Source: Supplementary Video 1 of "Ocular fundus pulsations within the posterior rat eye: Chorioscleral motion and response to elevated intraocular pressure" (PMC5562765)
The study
The authors use optical coherence tomography (OCT) in living, anaesthetised albino Sprague Dawley rats to map small axial motions of the choroid and sclera relative to the retina, together with blood perfusion, while eye pressure is raised stepwise through a needle in the anterior chamber.

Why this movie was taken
It shows the motion over the heart cycle at several pressures. Each block is a 3D rendering of the chorioscleral complex around the optic nerve head, from a scan of about 1.5 x 1.5 mm. Columns, which appear one after another, are 15, 65, 85 and 95 mmHg. Top row: whole volume; bottom row: only motion faster than 12 µm/s. Colour appears to encode axial velocity (no colour bar in the frames seen). Volumes are not live: a scan of about 15 s was sorted by heart-cycle phase (20 sections, three adjacent ones averaged). The magenta bars on the pulse trace at left appear to mark the phase shown. No clock or scale bar is visible.

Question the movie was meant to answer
Does the pulsatile motion differ between pressures, in strength or location?

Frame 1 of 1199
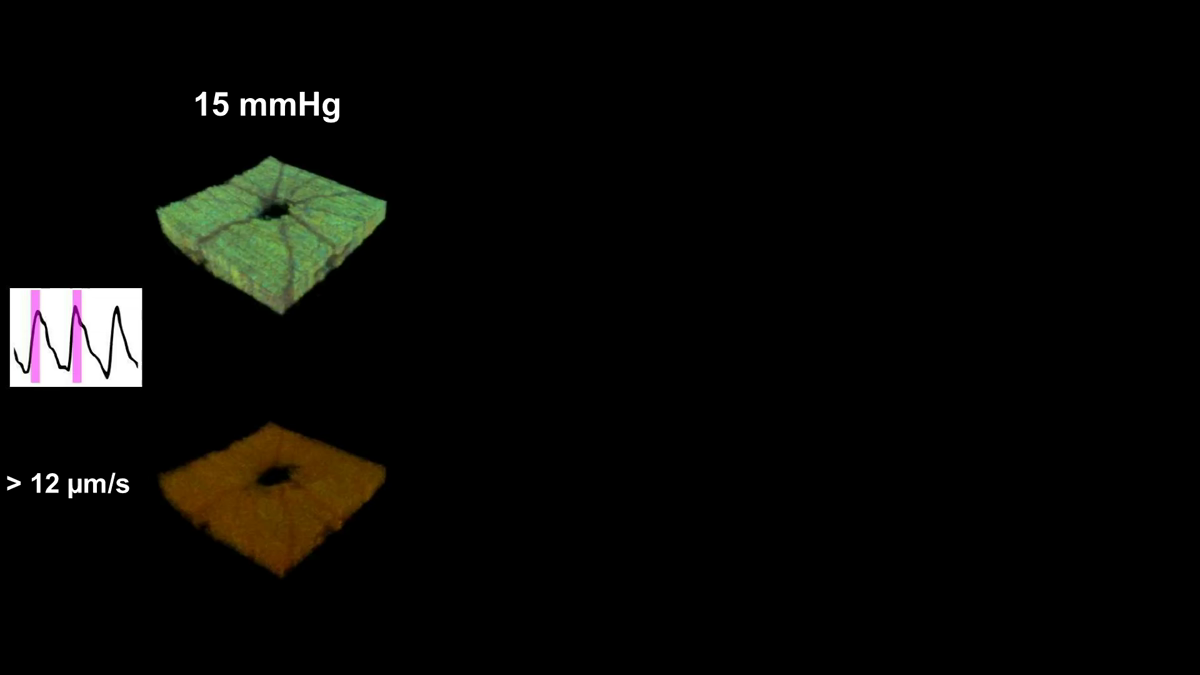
The choroid, the dense vascular bed that feeds the outer retina, lies on the collagenous sclera, and both are interrupted where the optic nerve leaves the eye, the dark central opening here. The dark branches radiating from it are most likely shadows of retinal vessels lying above. Because this rat is albino, little pigment blocks the light from reaching the sclera.

With each heartbeat, arterial inflow briefly exceeds venous outflow, so the choroid swells and then drains, moving the tissue axially relative to the retina. Vessels are held open by the difference between the pressure inside them and eye pressure. Raising eye pressure reduces that difference and so lowers perfusion pressure; as it nears diastolic arterial pressure, vessels might partly collapse between beats and reopen at systole, which could enlarge the pulsation until inflow fails. The pressure steps test this.

At 15 mmHg, near normal for a rat, the choroid should be well perfused. The marked phase falls around the systolic upstroke and peak, yet the tissue shows fairly uniform velocity. The signal above 12 µm/s is faint and spread around the nerve head, with no obvious focus, suggesting modest, broadly shared motion. One phase cannot give the amplitude or separate pulsation from residual bulk movement.

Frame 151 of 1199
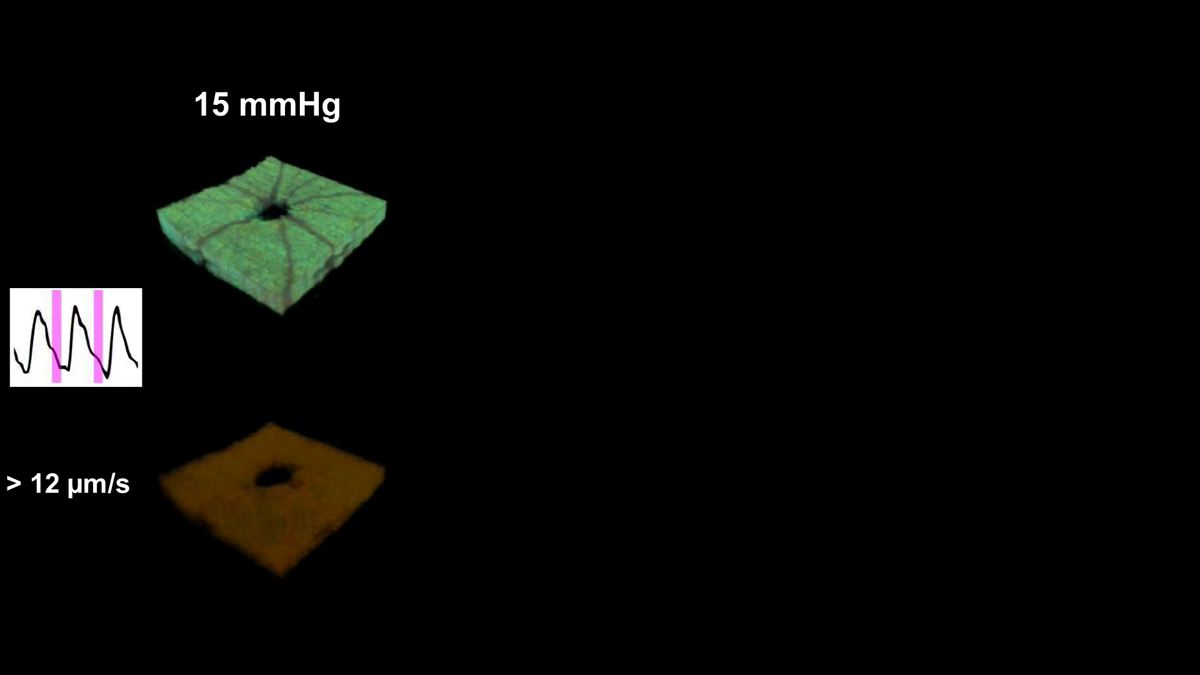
At 15 mmHg the chorioscleral tissue now shows a weak, pulse-locked change in velocity. Around the systolic upstroke and peak, the whole block carries its most distinct velocity, and the signal above 12 µm/s is slightly stronger. As the pulse falls toward late diastole, where the current frame sits, the encoded velocity shifts across the tissue and the fast signal dims. Both recover when the systolic phase returns, though that is probably the same phase-sorted data replayed rather than an independent beat.

This asymmetry fits a choroid that fills quickly in systole and drains more slowly through its veins in diastole, so the tissue moves fastest during the short filling phase. Whether the shift marks a reversal of direction cannot be told without the velocity scale. It is shared across the block with no clear focus at the nerve head, as expected from a broadly perfused bed, but incompletely removed pulse-locked movement of the eye could look similar. This weak, diffuse motion is the baseline for the higher pressures.

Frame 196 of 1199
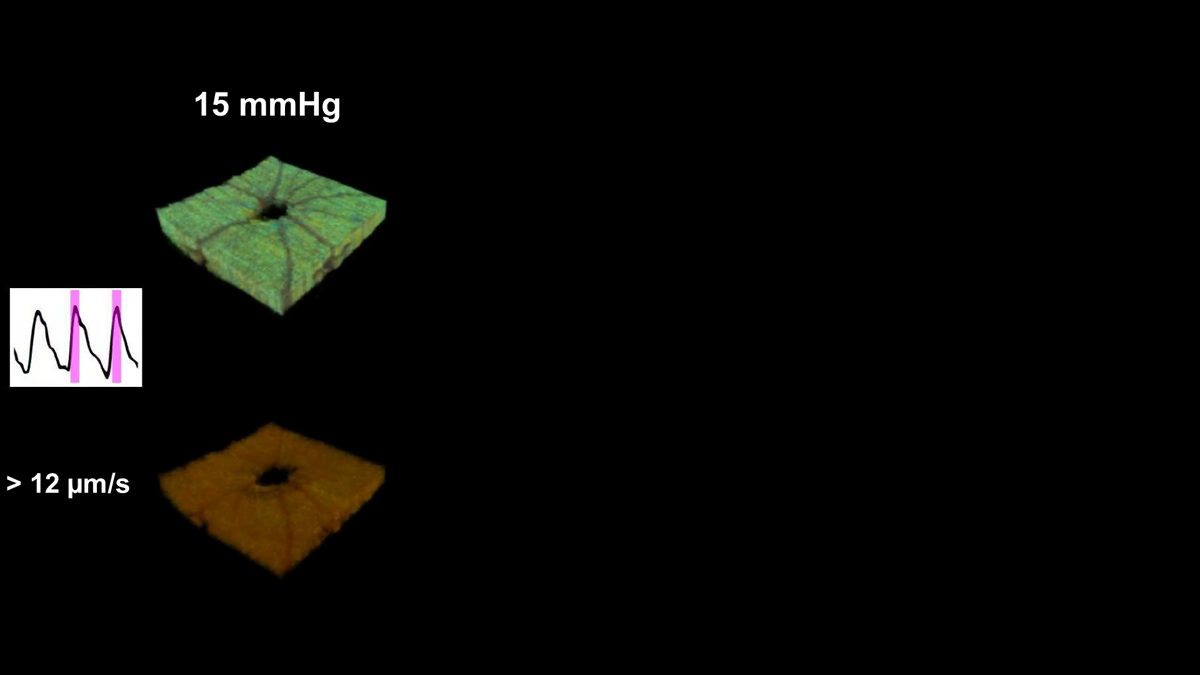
The choroid passes from late diastolic run-off into the next systolic filling, and the tissue velocity follows. Through the end of the fall and the pulse minimum the block stays nearly unchanged, as expected when inflow and venous drainage are close to balance. The encoded velocity begins to shift on the upstroke and is most distinct at the marked peak, where the signal above 12 µm/s also strengthens modestly and the vessel shadows stand out in it.

If choroidal volume simply tracked the trace, velocity would be greatest on the steep upstroke and near zero at the peak. The later maximum suggests that filling lags the recorded pulse, though averaging adjacent phases and an unknown recording site make this timing uncertain.

Slightly stronger fast specks appear at the nerve-head rim during the upstroke. They could mark pulsation of the posterior ciliary arteries, which enter near the nerve, but are too faint to separate from edge noise. The motion remains mostly diffuse.

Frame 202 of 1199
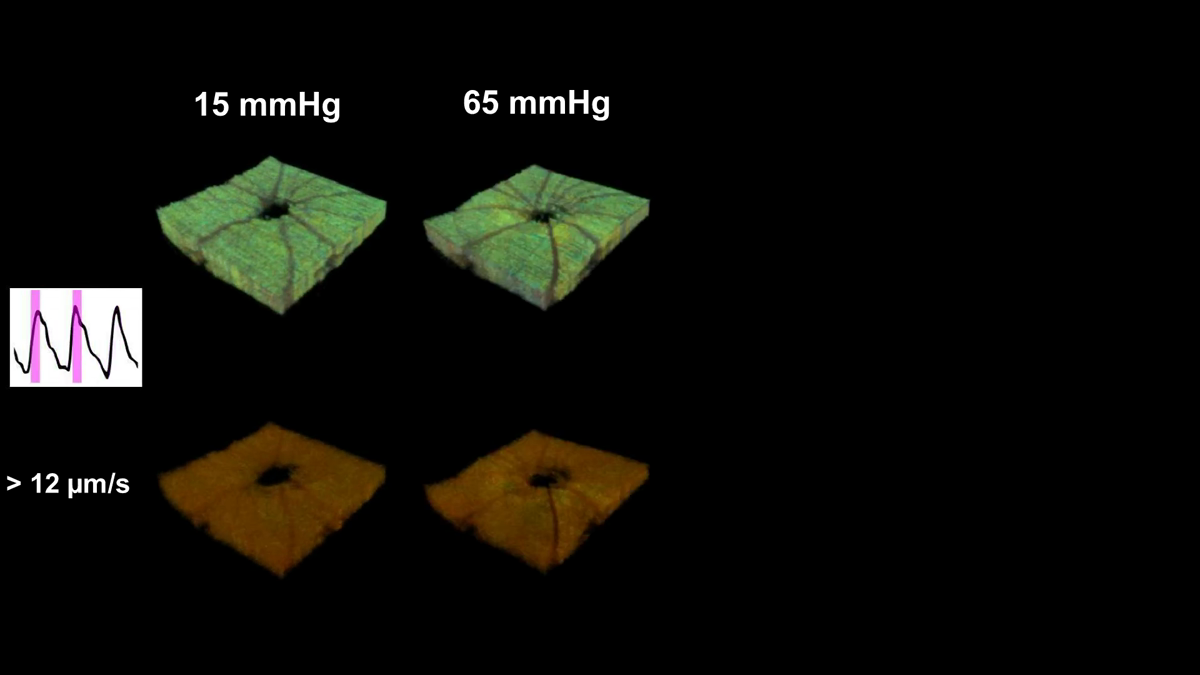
At 65 mmHg, the choroid and sclera no longer move as uniformly as at 15 mmHg. At a matching upstroke-to-peak phase, the tissue beside the nerve head carries patches of different velocity, and the signal above 12 µm/s is stronger in that surround than farther out. The 15 mmHg tissue stays diffuse. This is a separate scan at raised pressure, so the transition itself is not seen.

Eye pressure probably now lies closer to diastolic arterial pressure. Lower transmural pressure unloads the arterial walls and makes them more compliant, so each systole could distend them further. Posterior ciliary arteries enter the eye near the nerve, making them plausible drivers of the patches, which gives some support to the earlier suspicion of pulsation at the rim. Pressure-induced deformation around the scleral canal, or residual eye movement, remains possible. Whether the patches are pulsatile needs the rest of the heart cycle, but persistent fast motion at systole would argue against arrested inflow.

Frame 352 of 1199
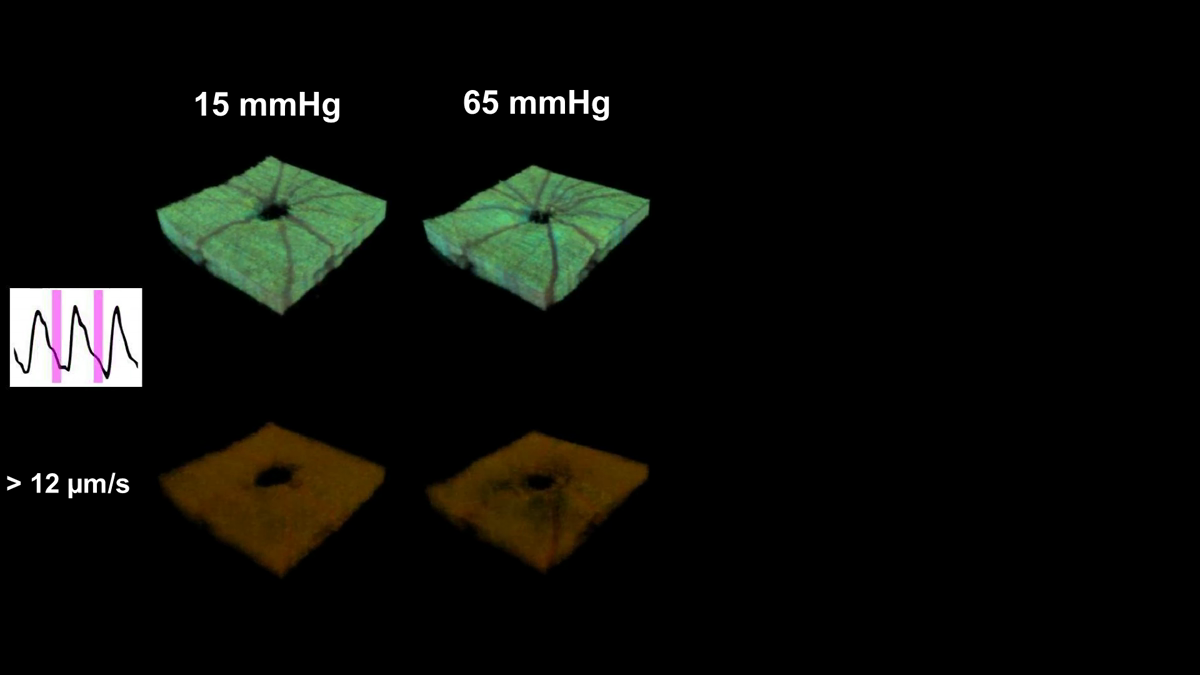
At 65 mmHg the tissue beside the nerve head pulses with the heartbeat, settling the question left open by the single systolic phase. Around the systolic upstroke and peak, these patches stand out in velocity and in the signal above 12 µm/s. As the pulse falls they fade, and by late diastole they shift the other way, becoming darker than their surroundings in the fast signal, most clearly near the pulse minimum. Systole then restores the original pattern, and the identical cycle that follows is probably a replay. The 15 mmHg tissue changes only weakly and evenly.

The same sites swing both ways, probably moving with arterial filling and then oppositely as vessels recoil and empty, perhaps with partial diastolic collapse. This favours local pulsation of posterior ciliary arteries over static deformation or whole-eye movement, though the arteries themselves are not resolved. If the fast display shows only one direction, the dark patches mark reversal rather than stillness. The even fast signal I earlier read as shared motion may be partly noise.

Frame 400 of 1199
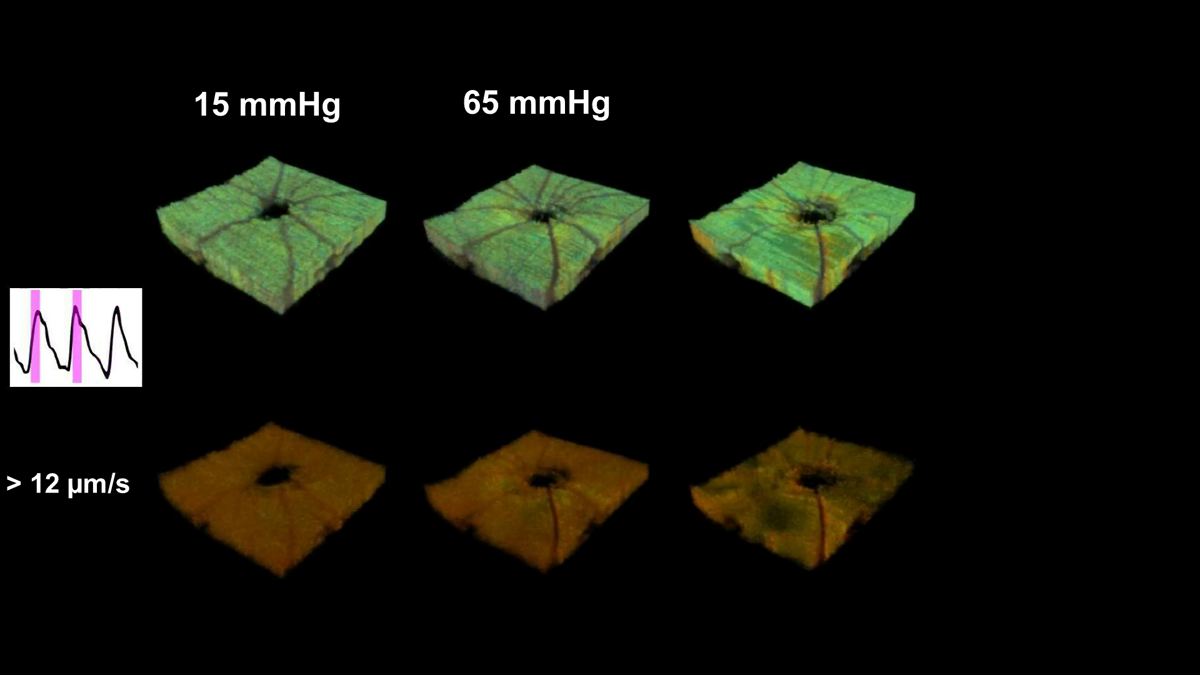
At what should be 85 mmHg (its label has not appeared), the choroid and sclera move much less uniformly, with neighbouring regions at clearly different velocities in the same systolic phase. A rim around the nerve head and tissue along a large vessel shadow stand out, while a broad patch away from the nerve is dark in the signal above 12 µm/s. At 65 mmHg, the dark peripapillary patches last through the pulse minimum into the early upstroke, then give way to the systolic pattern near the peak. The 15 mmHg tissue again changes only slightly.

Eye pressure is now probably near or above diastolic arterial pressure, so vessels may narrow or collapse between beats and be forced open in systole. Some regions could then swell as others lag or recoil, making the dark patch reversed or delayed motion rather than absent inflow. Streaks across the block suggest residual scan motion contributes, and one phase cannot yet show that these patches pulse.

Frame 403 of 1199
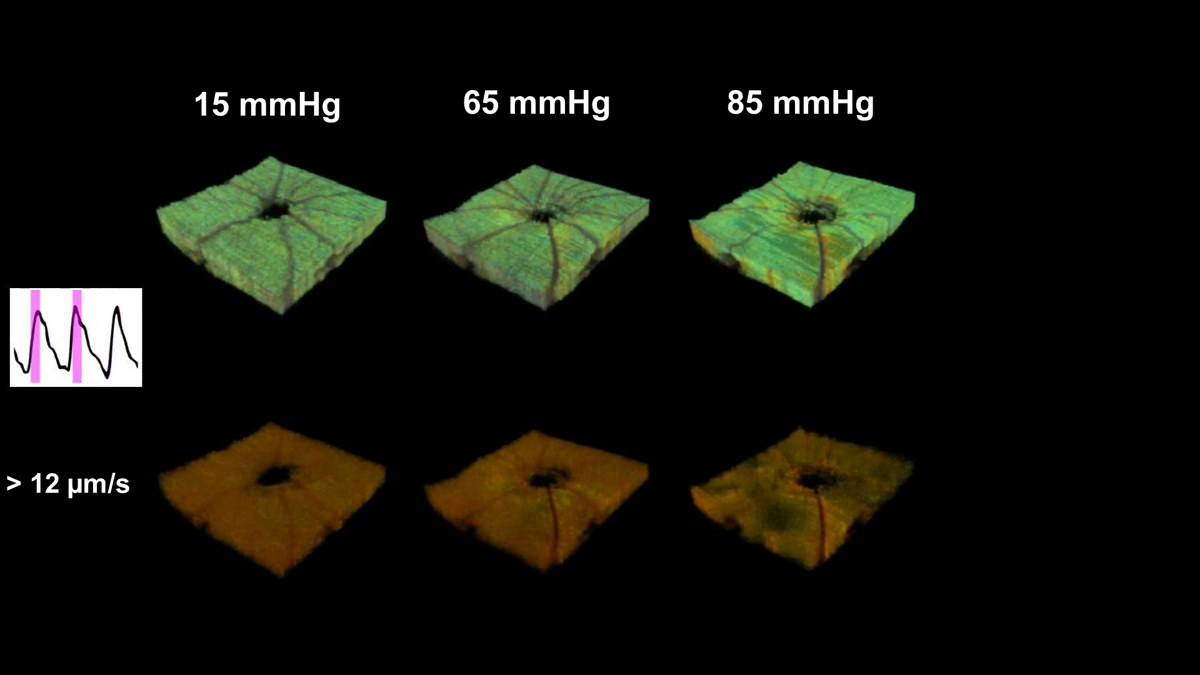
The choroid and sclera show no visible change, because the same systolic phase is still marked and the phase-sorted volumes are simply being held; the stillness says nothing about whether the tissue has stopped pulsing. The label now confirms that the uneven tissue belongs to the 85 mmHg scan, so the pressure I had inferred is correct.

At this pressure, the nerve-head rim, the strip along the large vessel shadow and the slower or oppositely moving patch away from the nerve keep the same places and contrast. That persistence is expected from a held volume and does not strengthen the case for vessels forced open in systole. If local arterial filling drives these regions, they should fade or swing the other way as the pulse falls, as the peripapillary patches did at 65 mmHg; a pattern fixed through diastole would instead point to residual scan motion or static deformation.

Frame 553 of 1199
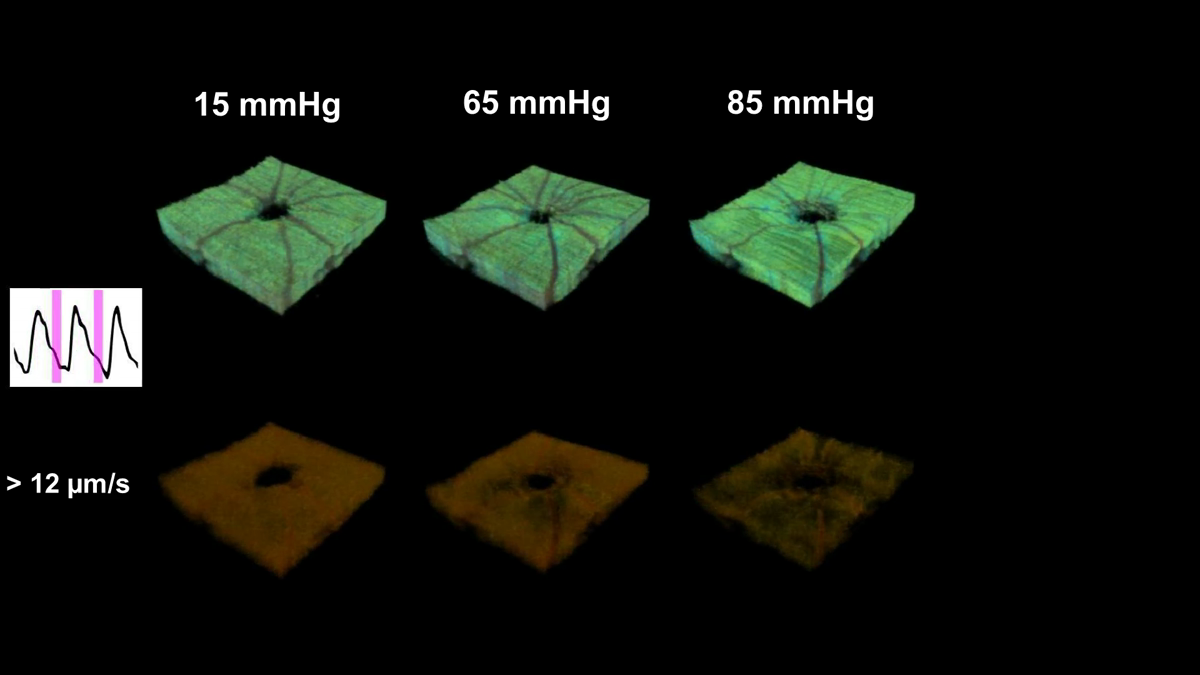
At 85 mmHg the chorioscleral tissue pulses with the heartbeat, so the uneven systolic pattern was not static deformation. As the pulse falls, the fast signal at the nerve-head rim roughly halves within a fifth of a cycle, while the outer edge holds its signal about twice as long. By late diastole, where the current frame sits, both have shifted velocity the other way and look dark in the signal above 12 µm/s, most deeply near the pulse minimum. The narrow strip on the large vessel shadow dims but stays visible. The systolic pattern then returns, in what is probably a replay.

The patch away from the nerve, dark in systole, blends in during diastole mainly because its surroundings dim, so it probably marks tissue that moves little rather than tissue moving the opposite way.

The strongest swing is larger than at 65 mmHg but patchier, while 15 mmHg stays weak and even. Vessels close to collapse probably empty in diastole and refill abruptly in systole, so pulsatile inflow likely persists, though velocity does not measure flow. The streaks remain through every phase, so residual scan motion still contributes.

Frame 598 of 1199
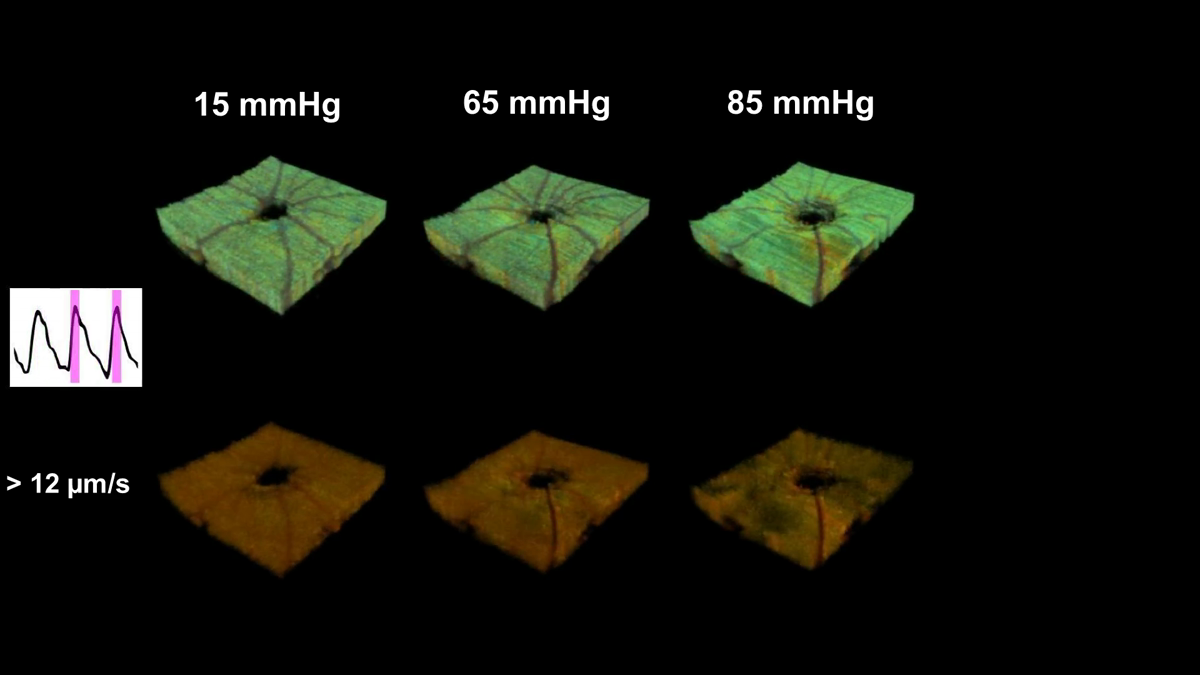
At 85 mmHg the choroid turns from its slow diastolic return to a fast systolic displacement, but not everywhere at once. The tissue around the nerve head holds its reversed velocity through late diastole and the pulse minimum. Tissue beside the large vessel shadow then shifts first, near the foot of the upstroke; the nerve-head rim follows on the upstroke, and the outer edge comes last, still gaining near the peak. The patch away from the nerve brightens only slightly, so it looks dark mainly because its surroundings brighten more.

This order could mean that arteries open into different choroidal territories in turn, or that some tissue is pulled along by its neighbours. The steps are about one averaged phase apart and different scan lines come from different beats, so sorting errors could mimic them.

If reopening had to wait for arterial pressure to exceed eye pressure, 85 mmHg should switch later than 65 mmHg. On the upstroke its rim is only slightly behind, and both trail the weak 15 mmHg shift. The trend fits delayed reopening but is smaller than the phase averaging, so full collapse is not shown.

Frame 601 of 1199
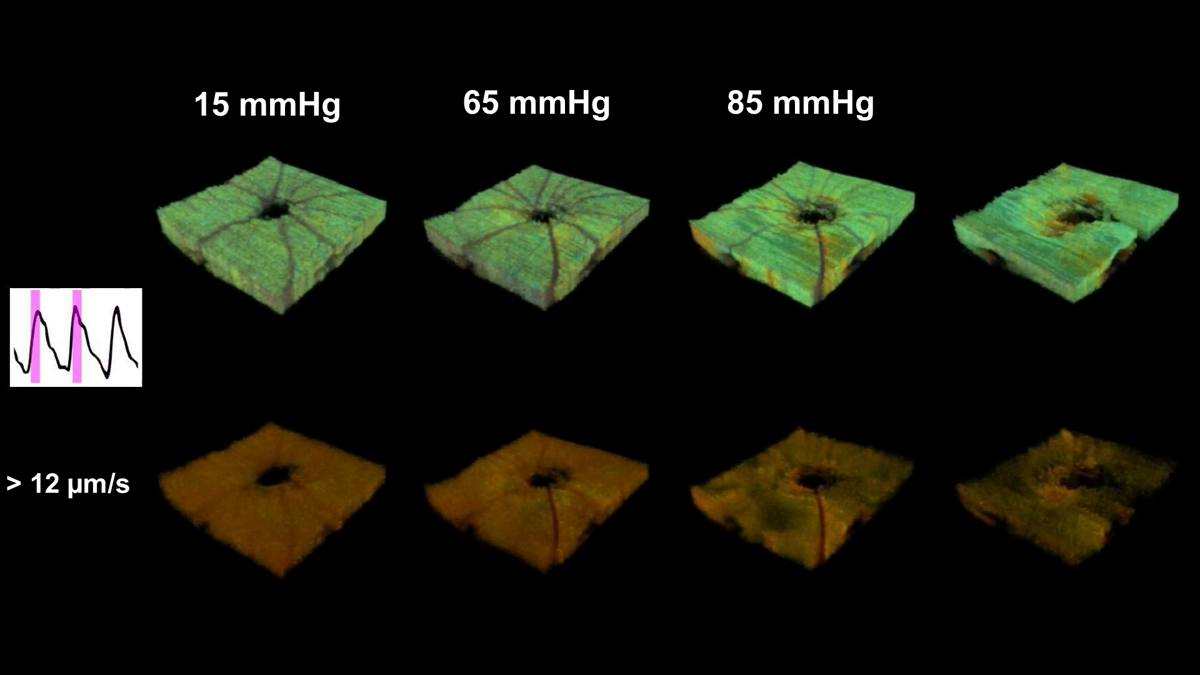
At what should be 95 mmHg (its label has not appeared), the tissue at the nerve head still moves strongly in systole, while much of the surrounding choroid and sclera shows little fast signal. Above 12 µm/s the block is patchier and dimmer than at 85 mmHg. Two broad patches flanking the rim carry velocity on the other side of neutral, the sense the rim takes in diastole at lower pressures, so they may be moving against it. Eye pressure has probably come close enough to arterial pressure (mean about 100 mmHg in anaesthetised rats of another strain, PMC3281054) that filling fails in much of the bed, while larger posterior ciliary arteries near the nerve still receive the pulse. One phase cannot show whether the flanking patches pulse.

The radiating vessel shadows have nearly vanished, and most are already thinner at 85 mmHg, as expected if retinal vessels were progressively compressed and emptied of blood. The streaks and a gap beside the nerve head, however, suggest that scan motion or lost signal degrades this volume.

At 85 mmHg the outer edge strengthens further as the marked phase steps on around the peak.

